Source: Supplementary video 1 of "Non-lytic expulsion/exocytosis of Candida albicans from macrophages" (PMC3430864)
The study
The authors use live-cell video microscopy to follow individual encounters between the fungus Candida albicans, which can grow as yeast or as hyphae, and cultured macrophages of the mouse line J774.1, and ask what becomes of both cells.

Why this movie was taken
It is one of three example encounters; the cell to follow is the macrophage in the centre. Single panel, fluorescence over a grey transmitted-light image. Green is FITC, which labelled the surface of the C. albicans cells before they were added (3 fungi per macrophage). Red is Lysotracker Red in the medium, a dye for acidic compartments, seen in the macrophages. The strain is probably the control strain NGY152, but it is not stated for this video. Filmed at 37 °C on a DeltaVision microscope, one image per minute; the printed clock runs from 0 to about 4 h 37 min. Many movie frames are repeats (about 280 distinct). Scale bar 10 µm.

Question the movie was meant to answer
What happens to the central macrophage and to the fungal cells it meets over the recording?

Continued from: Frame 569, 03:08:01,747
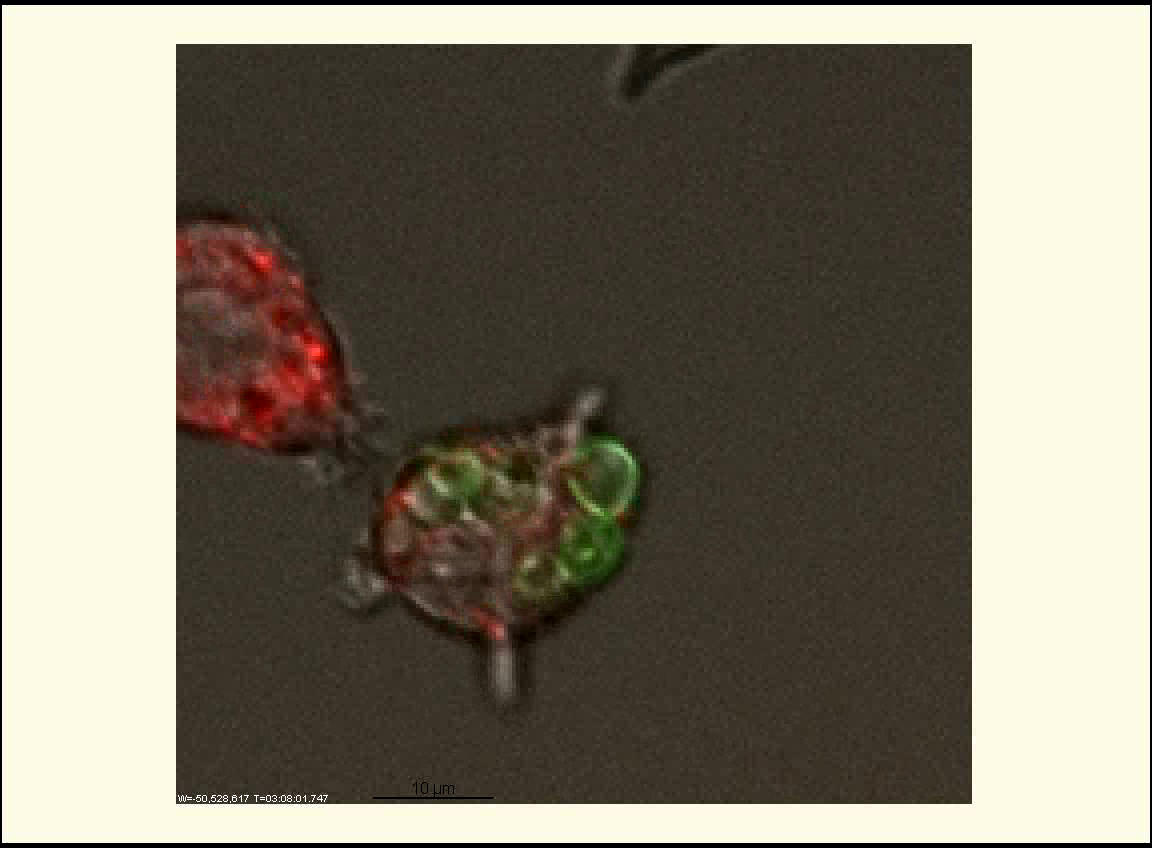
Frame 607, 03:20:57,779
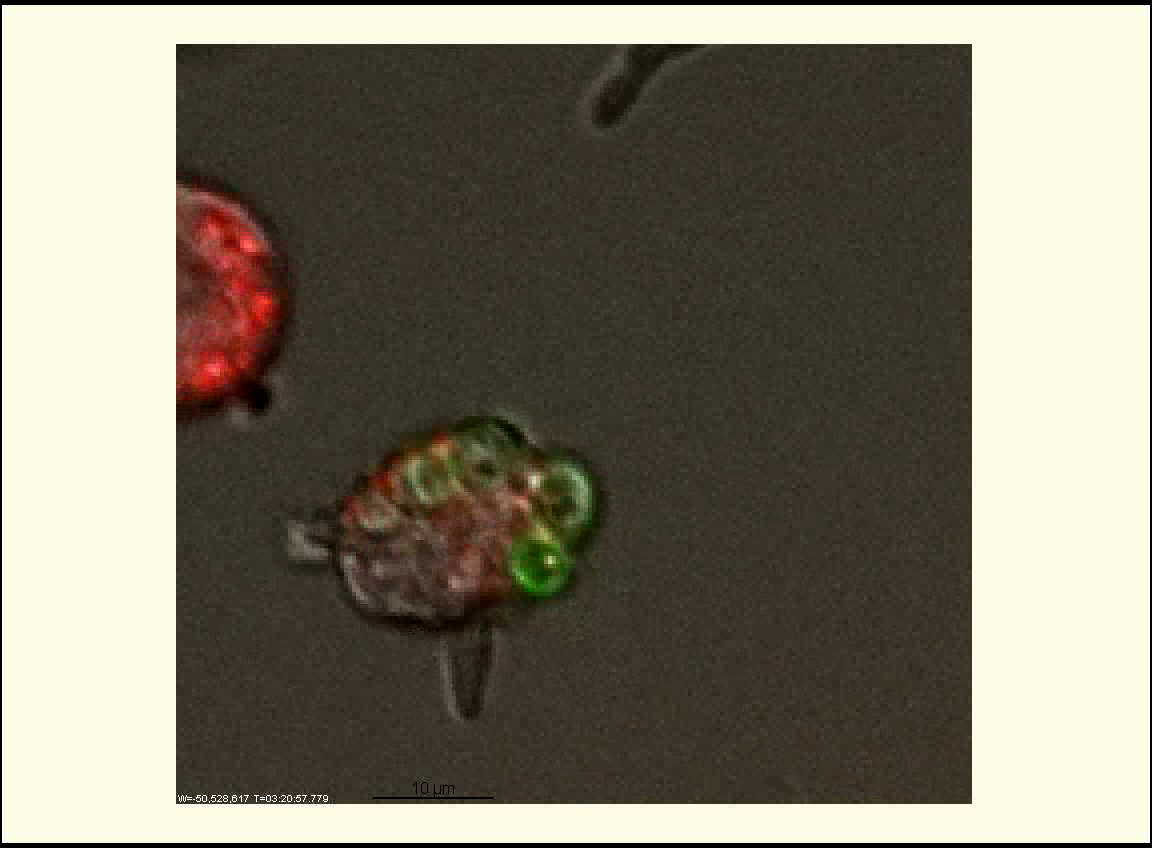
The swallowed fungi are probably now pushing hyphae out through the macrophage. The lower rod persists, and at about 194–199 minutes the cell becomes angular, its margin drawn toward this rod and toward a dark rod that stands out again by 192 at the neighbour-facing end, where a short one had shown at 169–176, as membrane pulled over stiff supports would be. By 201 the cell rounds again and the lower rod stands free, about 7 µm long. Its smooth, dark core resembles the unlabelled, probably hyphal filament lengthening at the field's edge, so hypha is now favoured, although no junction with a yeast is visible. The projection beside the bulging yeast instead collapses by about 194, more like a macrophage protrusion or a filament leaving focus.

FITC stays bright, most strongly on the lowest yeast, and Lysotracker stays weak, so the probable loss of acidity is sustained. A second yeast now bulges the margin. The neighbour, still rich in acidic compartments, briefly extends a process, then retracts and moves away without rescuing or engulfing anything.

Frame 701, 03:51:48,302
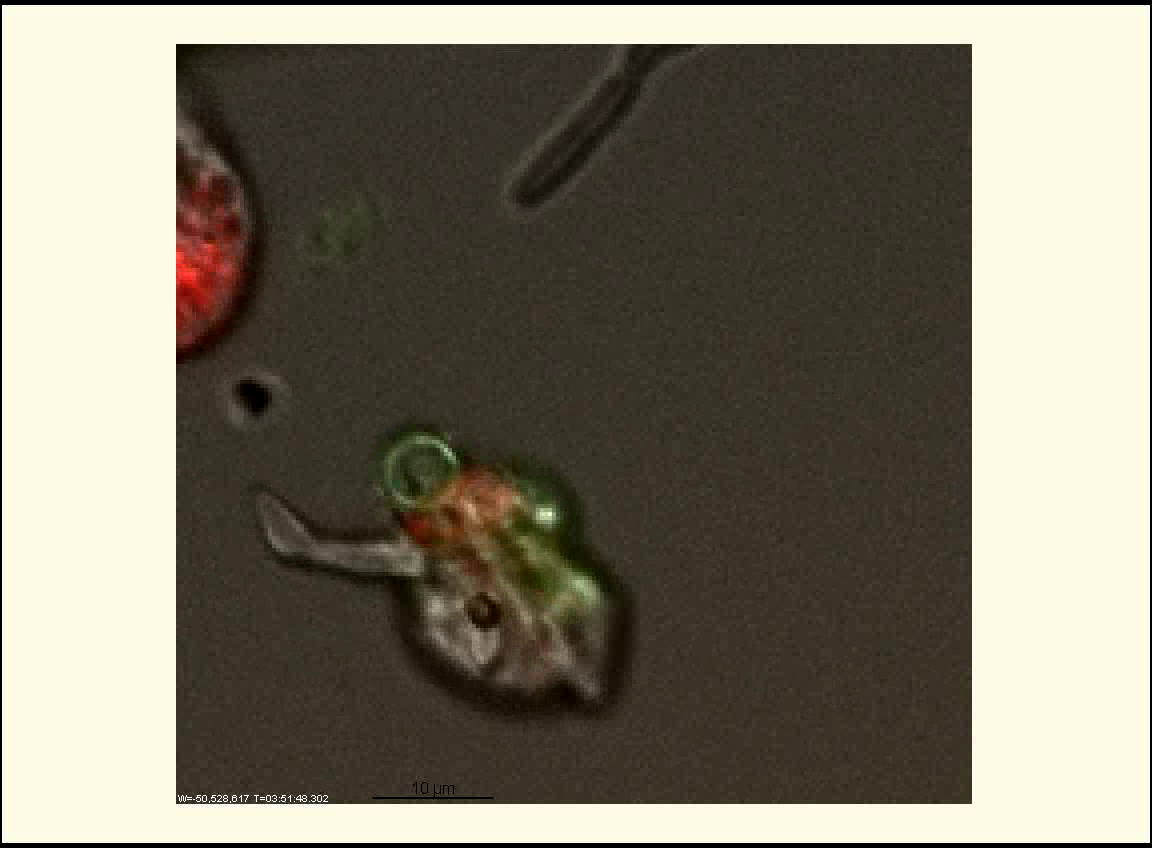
The swallowed fungus is now growing out of the macrophage. The neighbour-facing rod lengthens, and between about 206 and 221 minutes the macrophage's margin stretches along it as a tapered sleeve. By 227 that sleeve has pulled back, exposing a smooth, curved filament with little FITC and no Lysotracker; by 232 it is kinked and about 14 µm long. Sustained extension makes hypha much more likely than a macrophage protrusion. Its base lies beside an engulfed yeast at 227, the likely parent. The free hypha meanwhile advances about 10 µm, at roughly 0.3 µm per minute.

The lower rod becomes partly covered, drawing the margin into a point. The upper yeast bulges until its FITC outline lies largely beyond the cell body, but thin membrane could still cover it.

FITC on all the yeasts falls about fourfold at 220–222 minutes and recovers by 224. Lysotracker rises slightly meanwhile, and a FITC-positive cloud outside does not dim in step, so the lamp is not the cause; a brief reacidification is possible, though a focus change cannot be ruled out. Lysotracker remains in patches among the yeasts, while the opposite half looks swollen and nearly unlabelled. That could signal injury, but defocus prevents calling lysis. The neighbour recedes, leaving the black particle behind.

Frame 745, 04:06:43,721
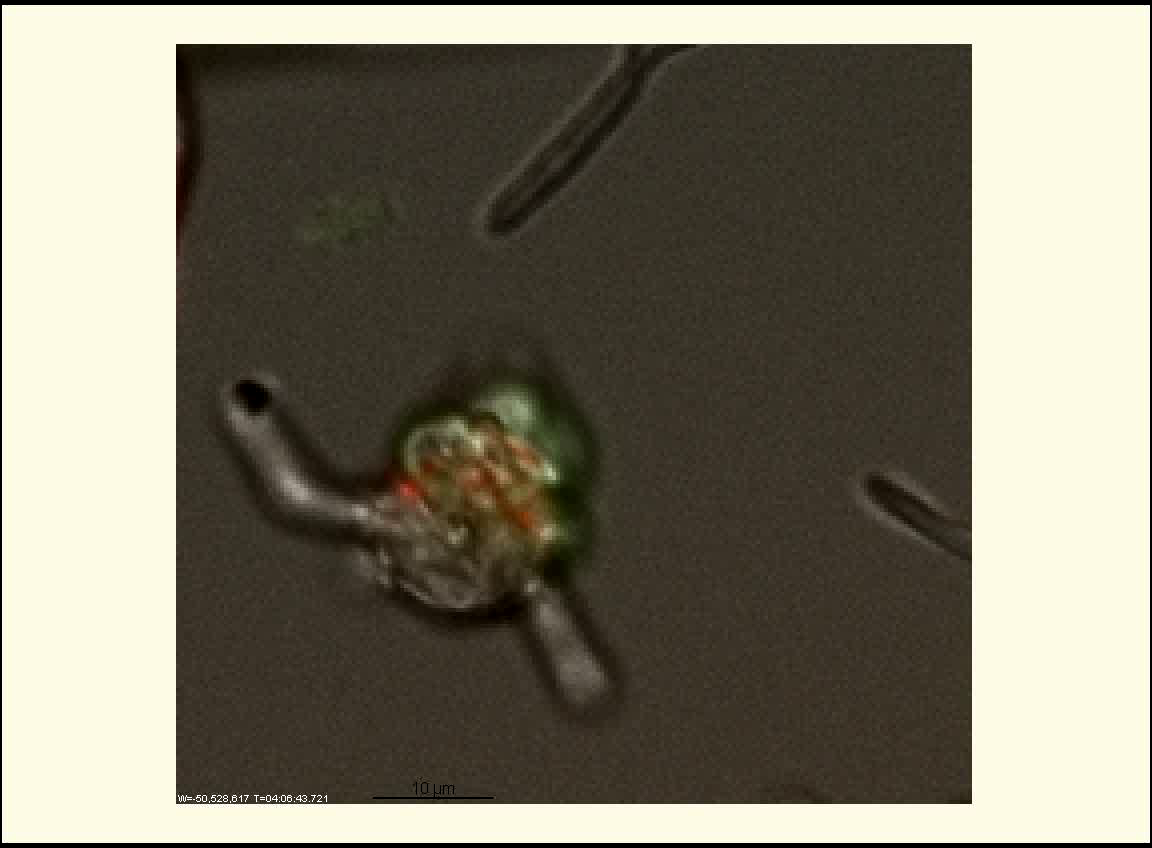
Hyphae from the swallowed fungi now protrude from two sides of a macrophage that is shrinking around them and probably dying. The lower filament looks about 10 µm long, but its tip barely advances. Most of its exposure comes from the host margin withdrawing by about 8 µm. Between about 237 and 241 minutes, its base meets a FITC-bright yeast, supplying the junction missing earlier and strengthening its identification as a hypha.

The neighbour-facing hypha grows beyond its kink by roughly 3 µm while also swinging upward, reaching the stationary dark body at about 244 minutes. The free hypha advances at a similar rate, roughly 0.2 µm per minute, so prior engulfment is not clearly slowing growth now.

A pale bleb appears beside the upper hypha's base by about 239 minutes, and the cell becomes granular and compact by 247. Injury is likely, but Lysotracker patches persist, so some acidic compartments remain and complete lysis is unproven. A smooth margin around the upper yeast at 241 suggests that it was still enclosed. The neighbour leaves view.

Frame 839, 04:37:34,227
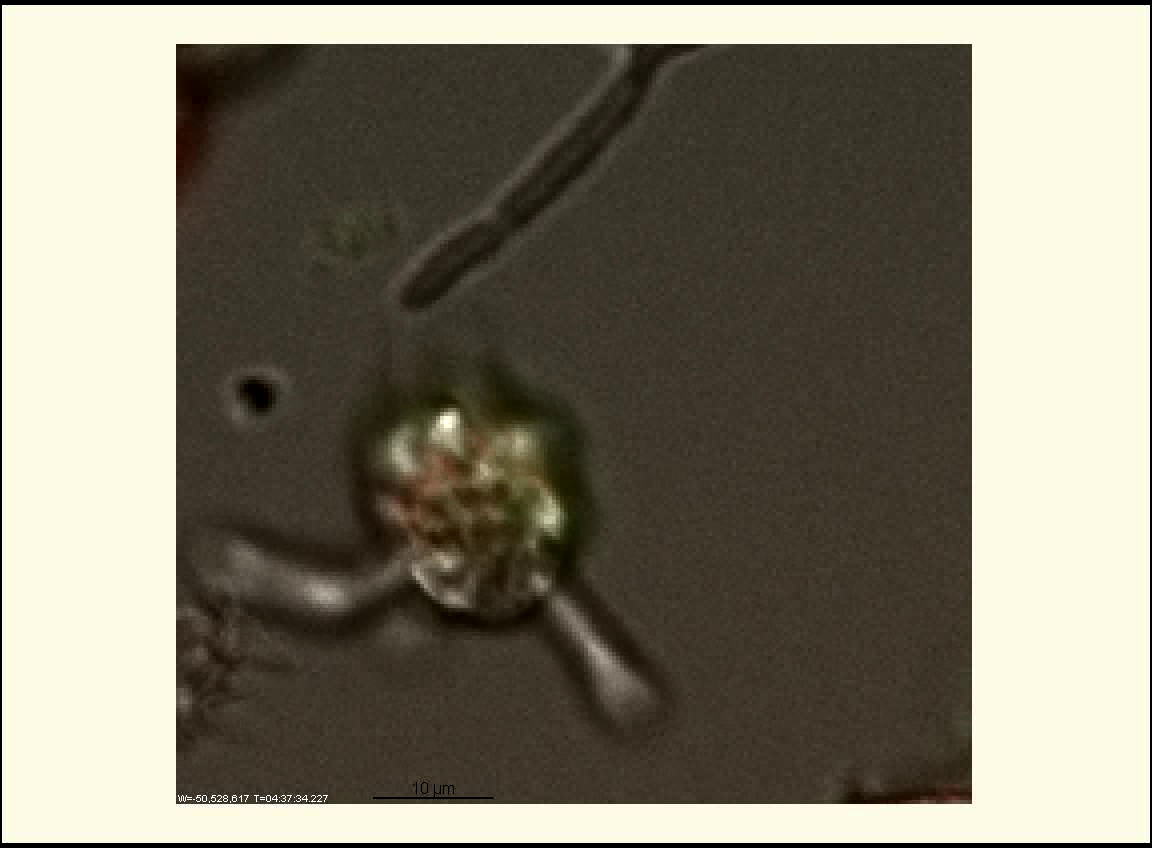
The swallowed fungi have outlasted their host's containment: hyphae project from a macrophage that no longer crawls or ruffles and is probably dying. From about 262 minutes it is a compact, granular ball with a pale bleb-like body beneath one hypha. Its Lysotracker patches, bright until about 252, fade to weak spots while a macrophage entering at the edge is labelled, suggesting a further loss of acidic compartments. Yeast outlines blur too, so focus contributes, and lysis remains unproven.

The lower hypha lengthens by about 2 µm. The neighbour-facing one swings off the stationary dark body by about 257 minutes without clear lengthening; both turn the same way, so the fungal bundle probably rotates with its host. Faint shadows above the upper yeasts could be a third, out-of-focus filament.

The free hypha advances 9–10 µm, about 0.3 µm per minute, with a new constriction, perhaps a septum. Its faster growth weakens my earlier suggestion that engulfment no longer slowed the hyphae. No macrophage visibly re-engulfs them, although spiky material reaches one hypha by 272.

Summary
The macrophage captures yeast with actin-driven protrusions and seals it in phagosomes that acidify; *C. albicans* counters by making hyphae. At 0 min the central macrophage probably already held two yeasts. It reversed polarity by 16 min, moved over a FITC-labelled chain at 17–20 min, and took a budded yeast at about 53–56 min. FITC dropped within minutes of each capture while free yeast stayed bright, as expected from proton pumping. Lysotracker formed a clear rim around only one yeast (37–43 min).

The swallowed fungi then stayed round for about two and a half hours, while a free yeast was already filamenting by 62–82 min. Containment faltered in steps. FITC flashed for about two minutes around two yeasts at 73.5 min, after which Lysotracker doubled beside them, and in two single images around another at 116–119 min. Flashes at both ends of the cell followed at 163, 166 and 173 min; from 180 min FITC stayed high, apart from a dip at 220–222 min, as Lysotracker weakened, so acidity was probably lost. Rods first showed at about 169–176 min and proved to be probable hyphae, projecting from two sides by 232–247 min. By 277 min the macrophage was a compact, granular ball, immobile and probably dying.

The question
The movie answers this partly. The macrophage ate a chain and a budded yeast, besides probable earlier meals (frames at 0, 24 and 56 min), but did not visibly destroy them. FITC-labelled outlines remain at 188 min, and by 277 min two hyphae protrude from a shrunken, granular host. At least some engulfed fungi therefore survived and outgrew it, most securely the one whose hypha met a FITC-bright yeast at 237–241 min. Macrophage death is likely but unproven, because no membrane-integrity dye was used and focus worsened; in other work macrophages can survive hyphal escape (PMC7713255). The movie does not show each yeast's fate, which meal made each hypha, or whether hyphae pierced the membrane or left by another route.

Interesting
1. FITC flashed and recovered before it stayed high, in the minutes when the first rods appeared. This resembles the pH flashes that other work attributes to hyphal growth tearing phagosomes that at first reseal (PMC6134096). The first flashes came long before any visible hypha, and later ones were synchronous across the cell, so the order and cause are unresolved. I am moderately confident of the pH rises. Ratiometric pH imaging every few seconds with a galectin-3 damage reporter, in wild-type and yeast-locked strains, would separate leakage, pump failure and focus.

2. Engulfed yeasts showed hyphae nearly two hours later than a free one. Confinement or acid may delay the switch, but yeasts differ and early hyphae could be hidden; confidence is low to moderate. Counting germination times in many cells, with and without bafilomycin (which blocks proton pumping), would test this.

3. A lower hypha was exposed mainly as the host margin withdrew, and a membrane sleeve pulled back from the other. Host collapse may thus help release hyphae. The retraction is fairly clear, its cause uncertain. A membrane marker, a death dye and 3D imaging would show whether piercing precedes shrinkage.

